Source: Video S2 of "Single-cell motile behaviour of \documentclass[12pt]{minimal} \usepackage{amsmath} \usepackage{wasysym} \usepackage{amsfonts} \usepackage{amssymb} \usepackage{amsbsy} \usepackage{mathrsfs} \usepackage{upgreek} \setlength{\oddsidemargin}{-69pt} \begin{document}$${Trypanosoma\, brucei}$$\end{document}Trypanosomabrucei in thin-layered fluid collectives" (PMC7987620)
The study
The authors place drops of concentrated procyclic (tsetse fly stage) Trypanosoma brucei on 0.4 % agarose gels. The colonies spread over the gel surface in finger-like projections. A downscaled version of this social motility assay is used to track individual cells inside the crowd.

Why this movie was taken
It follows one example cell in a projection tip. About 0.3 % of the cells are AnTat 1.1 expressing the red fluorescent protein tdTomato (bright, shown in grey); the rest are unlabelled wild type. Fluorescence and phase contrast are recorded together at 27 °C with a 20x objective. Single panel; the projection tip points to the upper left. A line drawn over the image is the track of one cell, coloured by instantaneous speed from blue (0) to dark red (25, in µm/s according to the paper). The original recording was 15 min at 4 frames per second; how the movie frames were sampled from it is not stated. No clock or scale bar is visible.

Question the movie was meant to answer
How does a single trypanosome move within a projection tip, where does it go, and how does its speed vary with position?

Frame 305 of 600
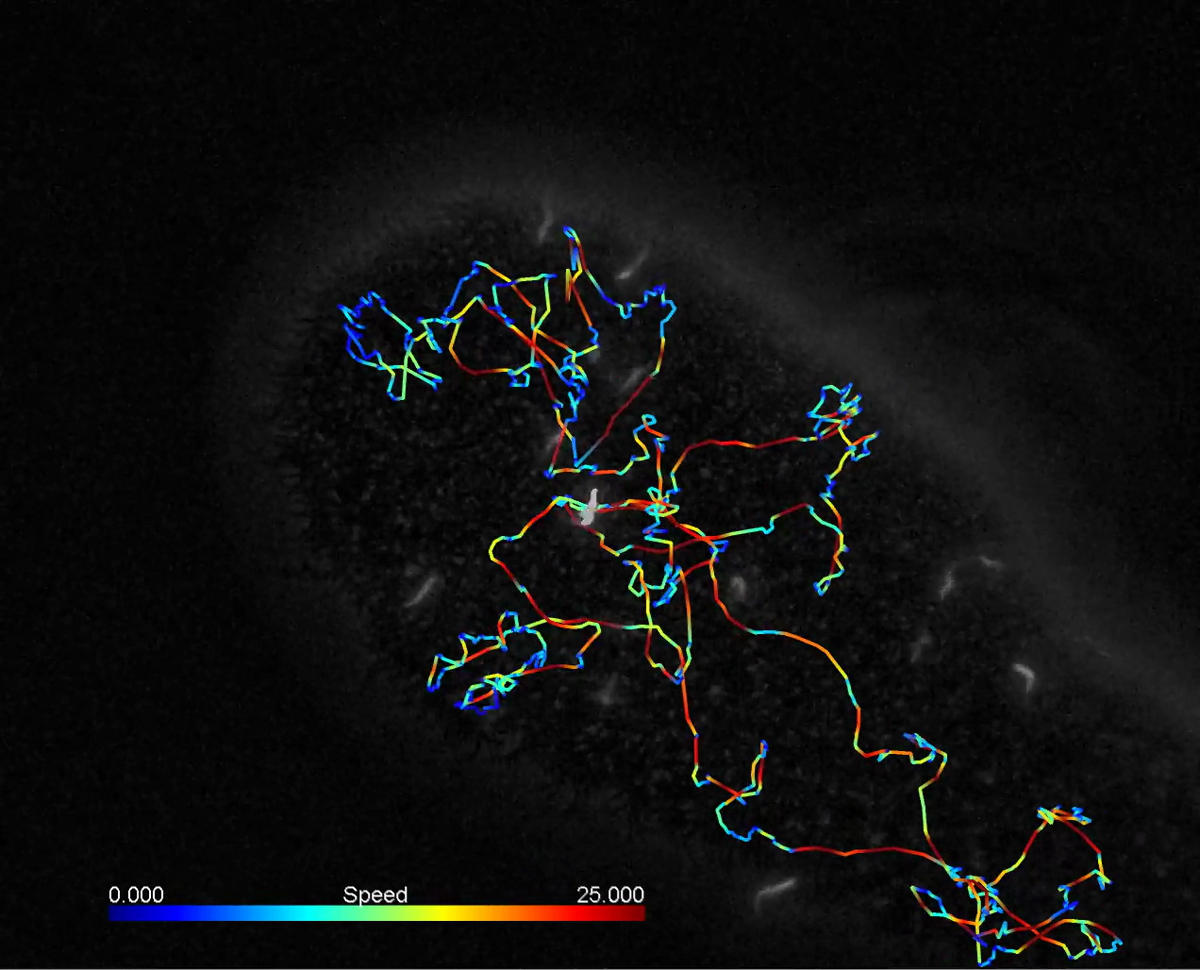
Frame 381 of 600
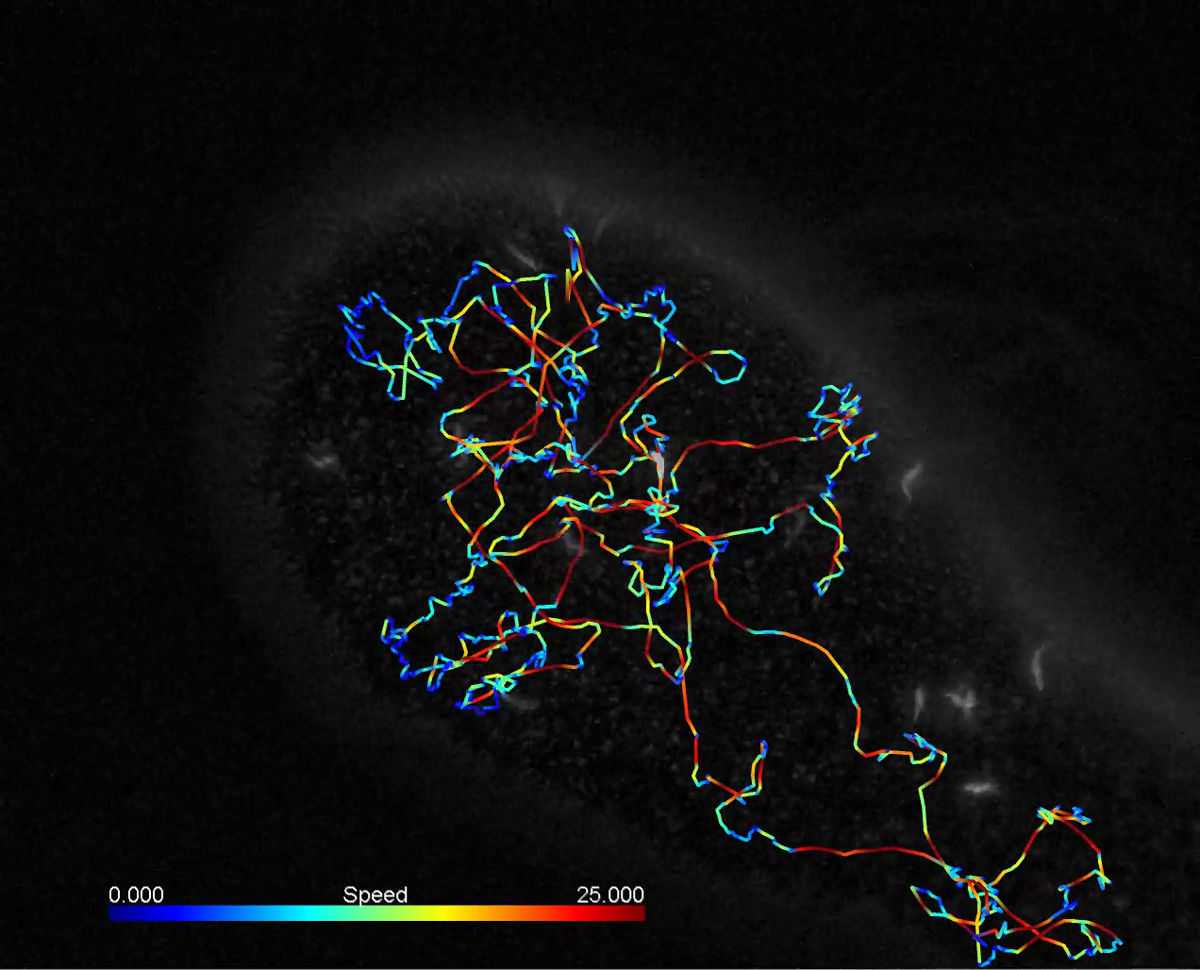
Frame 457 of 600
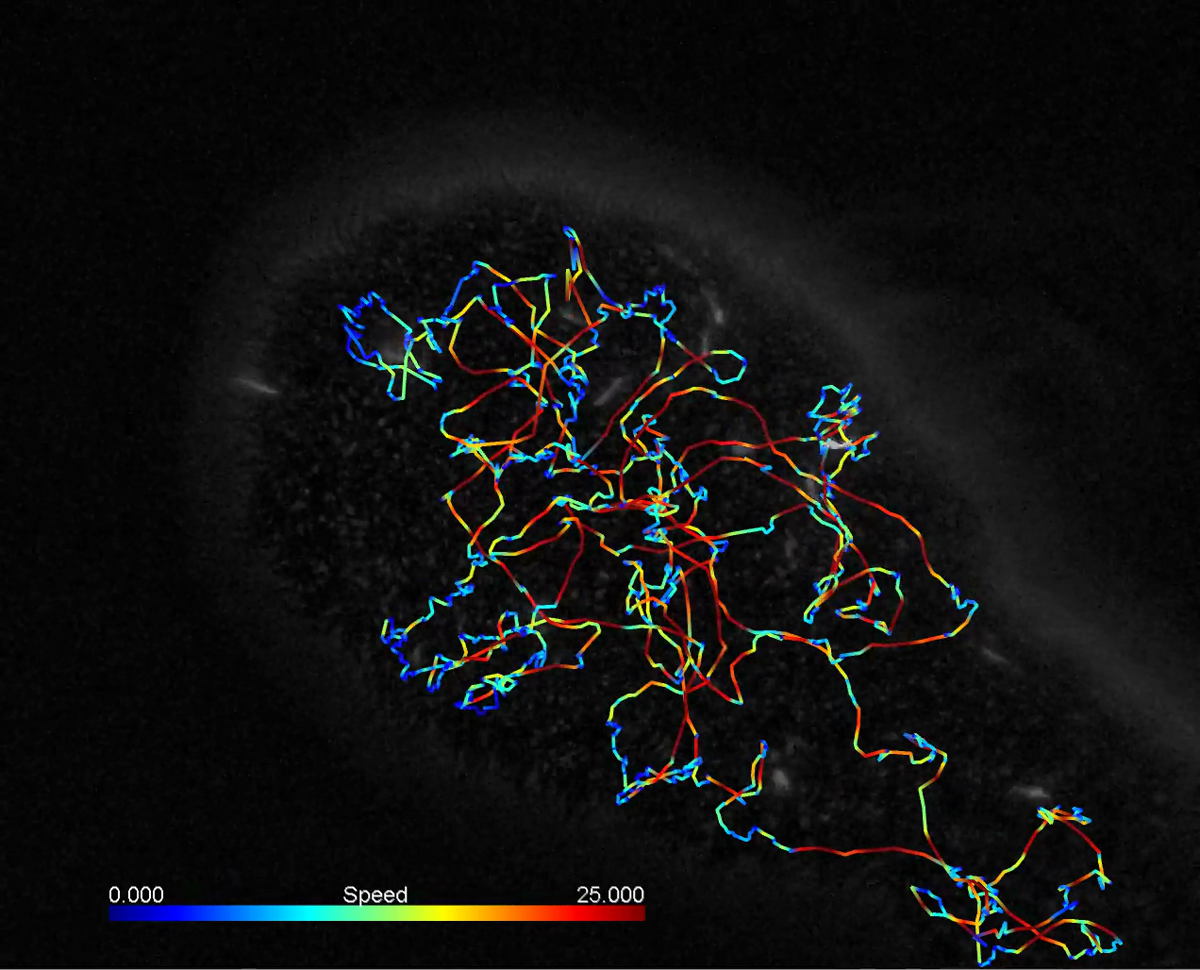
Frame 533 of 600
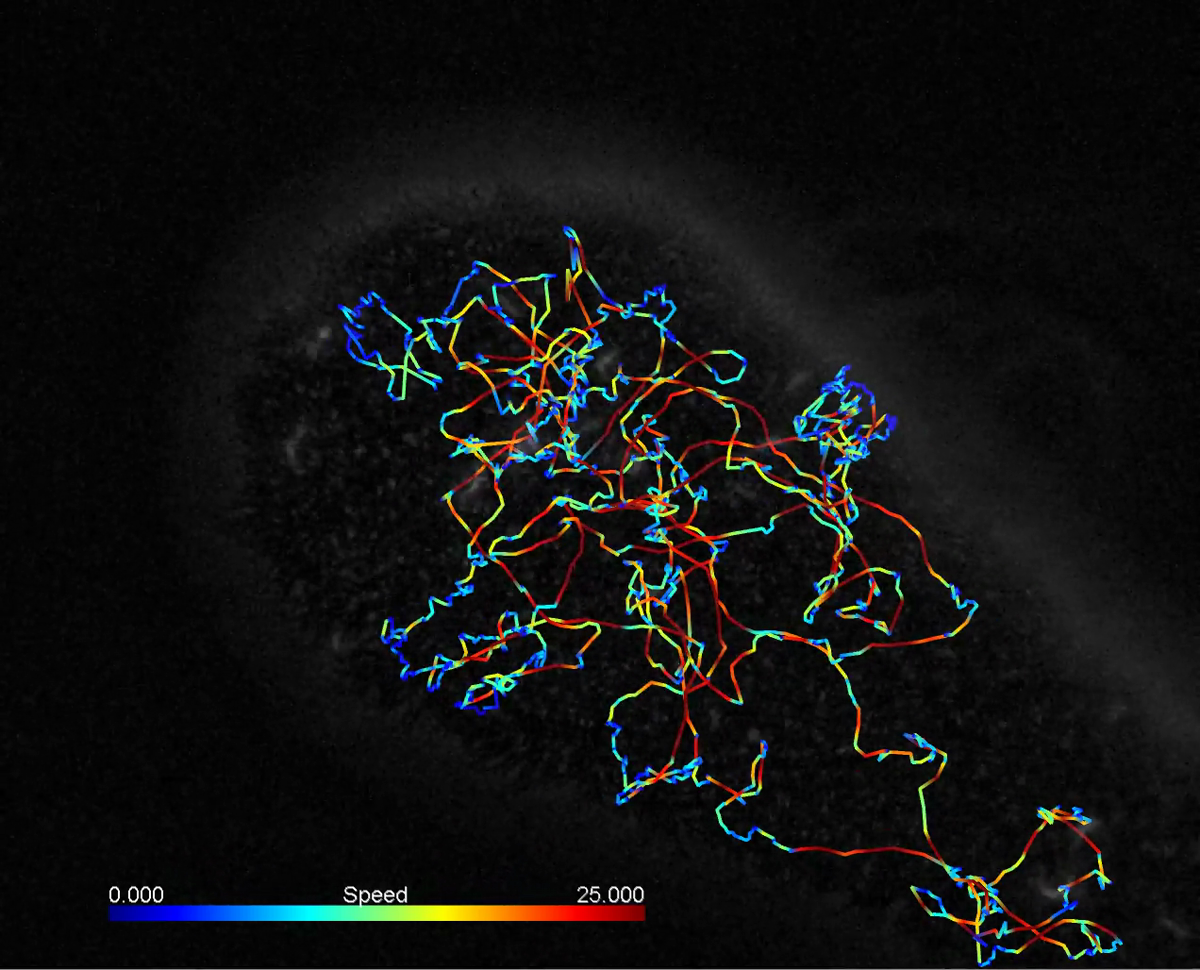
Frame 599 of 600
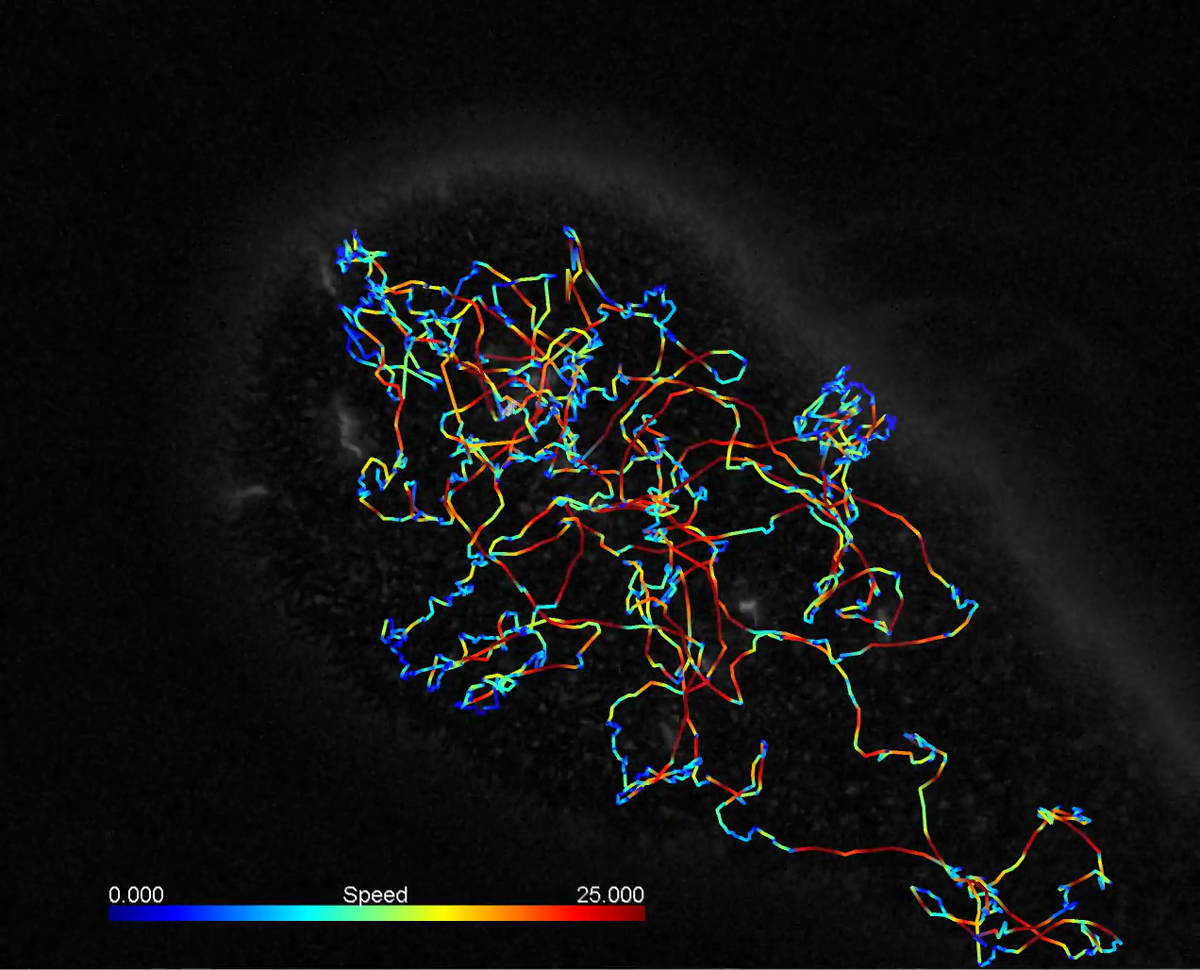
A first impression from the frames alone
The front advances while the tracked cell is mostly elsewhere. Seen: the leading face hardly moves until about frame 300. It then ends one to two body lengths farther out, and from about frame 457 labelled cells lie beyond the opening loop. During most of the advance the tracked cell is on the flanks, in the interior or behind the tip. It returns to the front only after about frame 533. Inference: this cell does not lead continuously, and cells may push in turn on an edge that yields slowly, or fluid may enter the tip. The late onset hints at a threshold, such as cell number, osmotic fluid uptake or release of a pinned contact line. One track cannot exclude other leader cells.

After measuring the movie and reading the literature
Trypanosome finger advances while one cell roams
A finger of crowded trypanosomes crept forward about one cell length in 15 minutes while the one tracked cell was mostly elsewhere; its nose crept from the start, while the rim on either side stood nearly still for about the first six minutes and then moved.

In this movie a finger of densely packed procyclic trypanosomes creeps over soft agarose while one fluorescent cell is tracked. The first reader saw the front stay put until about frame 300, then advance while the tracked cell was elsewhere, and suggested a threshold or cells pushing in turn.

The cause cannot be tested here. Only 0.3 % of cells are labelled, there are no fluid tracers, and this is one finger. Late onset was absent in the one other movie that could test it.

The advance is real. Fixed marks hold still, bar noise in the first bins, while the rim moves about one body length in 15 min. My tangent speed of 1.2-1.5 um/min agrees with the paper's 1.4 if the Fig. 5 grid is 50 um; the captioned 100 um would make the cells about twice too long.

The late start is partly right. By frames 201-260, 10 of 31 rays, all at the nose, had advanced 4-10 half-px; the other 21 had hardly moved or had slipped back. Afterwards all 31 advanced. The west face breaks at frame 230-260 at every edge threshold and then moves at about 3 um/min; the axis face has no supported break. Support weakens when the noisy first 100 frames are dropped, and the second edge measure, the limit of moving cells, agrees on the west but failed on the other two faces.

The tracked cell was located in 394 of 462 frames between 78 and 539. It was in the rim strip of the three faces in none of them. A looser strip holds it briefly at 78-97, 370-374 and 537-539. This absence is expected: cells roam, and many line the rim. In Video S3 the front also advances while its tracked cell roams, by eye, at near-constant speed on 5 of 6 rays.

Labelled cells become frequent at the west rim mainly after frame 320, later than the onset there. They may follow the edge and not push it; one or two cells cannot decide. Sides that start within about 40 frames of each other leave room for a tip-wide change, and a pinned contact line is also possible, but neither is shown.

The paper already has the main point: Fig. 5b gives start and end rim, Fig. 5d late tracks beyond early ones, Fig. 5c the cell leaving and returning, and the text finds no collective motility driving the border. A later model lets repeated collisions open the boundary. What remains is one uneven start, not plotted there. Edge tracking across the authors' other 15-min recordings would show whether it recurs. I rate it low.

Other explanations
1. Pinned contact line that releases (~20 %). For: stall or slight retreat on the west (up to -5 half-px), then 3.1 um/min. Against: no pinning object shown; the dark mark near the west rim may be dust; one episode.
2. Tip-wide change such as fluid uptake, cell number or pressure from behind (~20 %). For: west and top start moving within ~40 frames of each other, and 21 of 31 rays share the pattern. Against: the 10 nose rays advance before it, and the axis face has no supported break; the paper reports no net influx of labelled cells.
3. Cells pushing in turn. For: labelled cells are more frequent at the west rim later, and the paper says aligned groups only rarely push the border. Against: west occupancy rises mainly after 320, later than the ~250 onset, so cells may simply follow the edge; too few cells to decide.
4. Unlabelled leader cells that stay at the front. Not testable at 0.3 % label. The text says cells remain at the rim for up to seconds.
5. Artefact. Drift is excluded. Focus or halo change is unlikely on the west, where the moving-cell limit breaks at the same time; that check failed on the other two faces. Labelled-cell bloom may explain a bump at ~450-490 on ray 198.

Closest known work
Nearest: PMC7987620 (source, opened). Same recording: reports the advance, the roaming cell and no collective motility driving the border. Differs: start and end rim only. Left as new: one episode of uneven onset by sector in one finger.
PMC2813273 (Oberholzer 2010, passages opened): projections advance at a steady 2.3 um/min; peripheral 'scouts' move out and back, and their return can trigger local outward movement. Differs: no sector-by-sector rim time course in the passages read.
PMC13489481 (agent-based model 2026, passages opened): collisions progressively open boundary sites, so the edge yields to many cells in turn. Same idea as the first reader's; a model, no measured stall in the passages read.
PMC4616241 (B. subtilis, passages opened): surface-tension barrier breached at one place, then a tendril streams out. Similar local release; other organism and larger scale.
PMC11653114 (passages opened): colony growth phases, at whole-colony scale.
PMC6491038, PMC8807625 (abstract openings only): fluid uptake in swarms; pH taxis.

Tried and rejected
First edge tracker locked on the track overlay and labelled cells at 150-165 and 210 deg; replaced by a search from outside in. Whole-front late onset: rejected for the nose only; my first wording, that the finger as a whole did not wait, was too strong, since 21 of 31 rays did. Drift: rejected. Cell arrival as trigger on the west: not supported. Moving-cell limit as a second edge: usable on the west only. Fall in labelled count as a density change: not used. Late onset in S3: not found; ray 180 there failed to track.

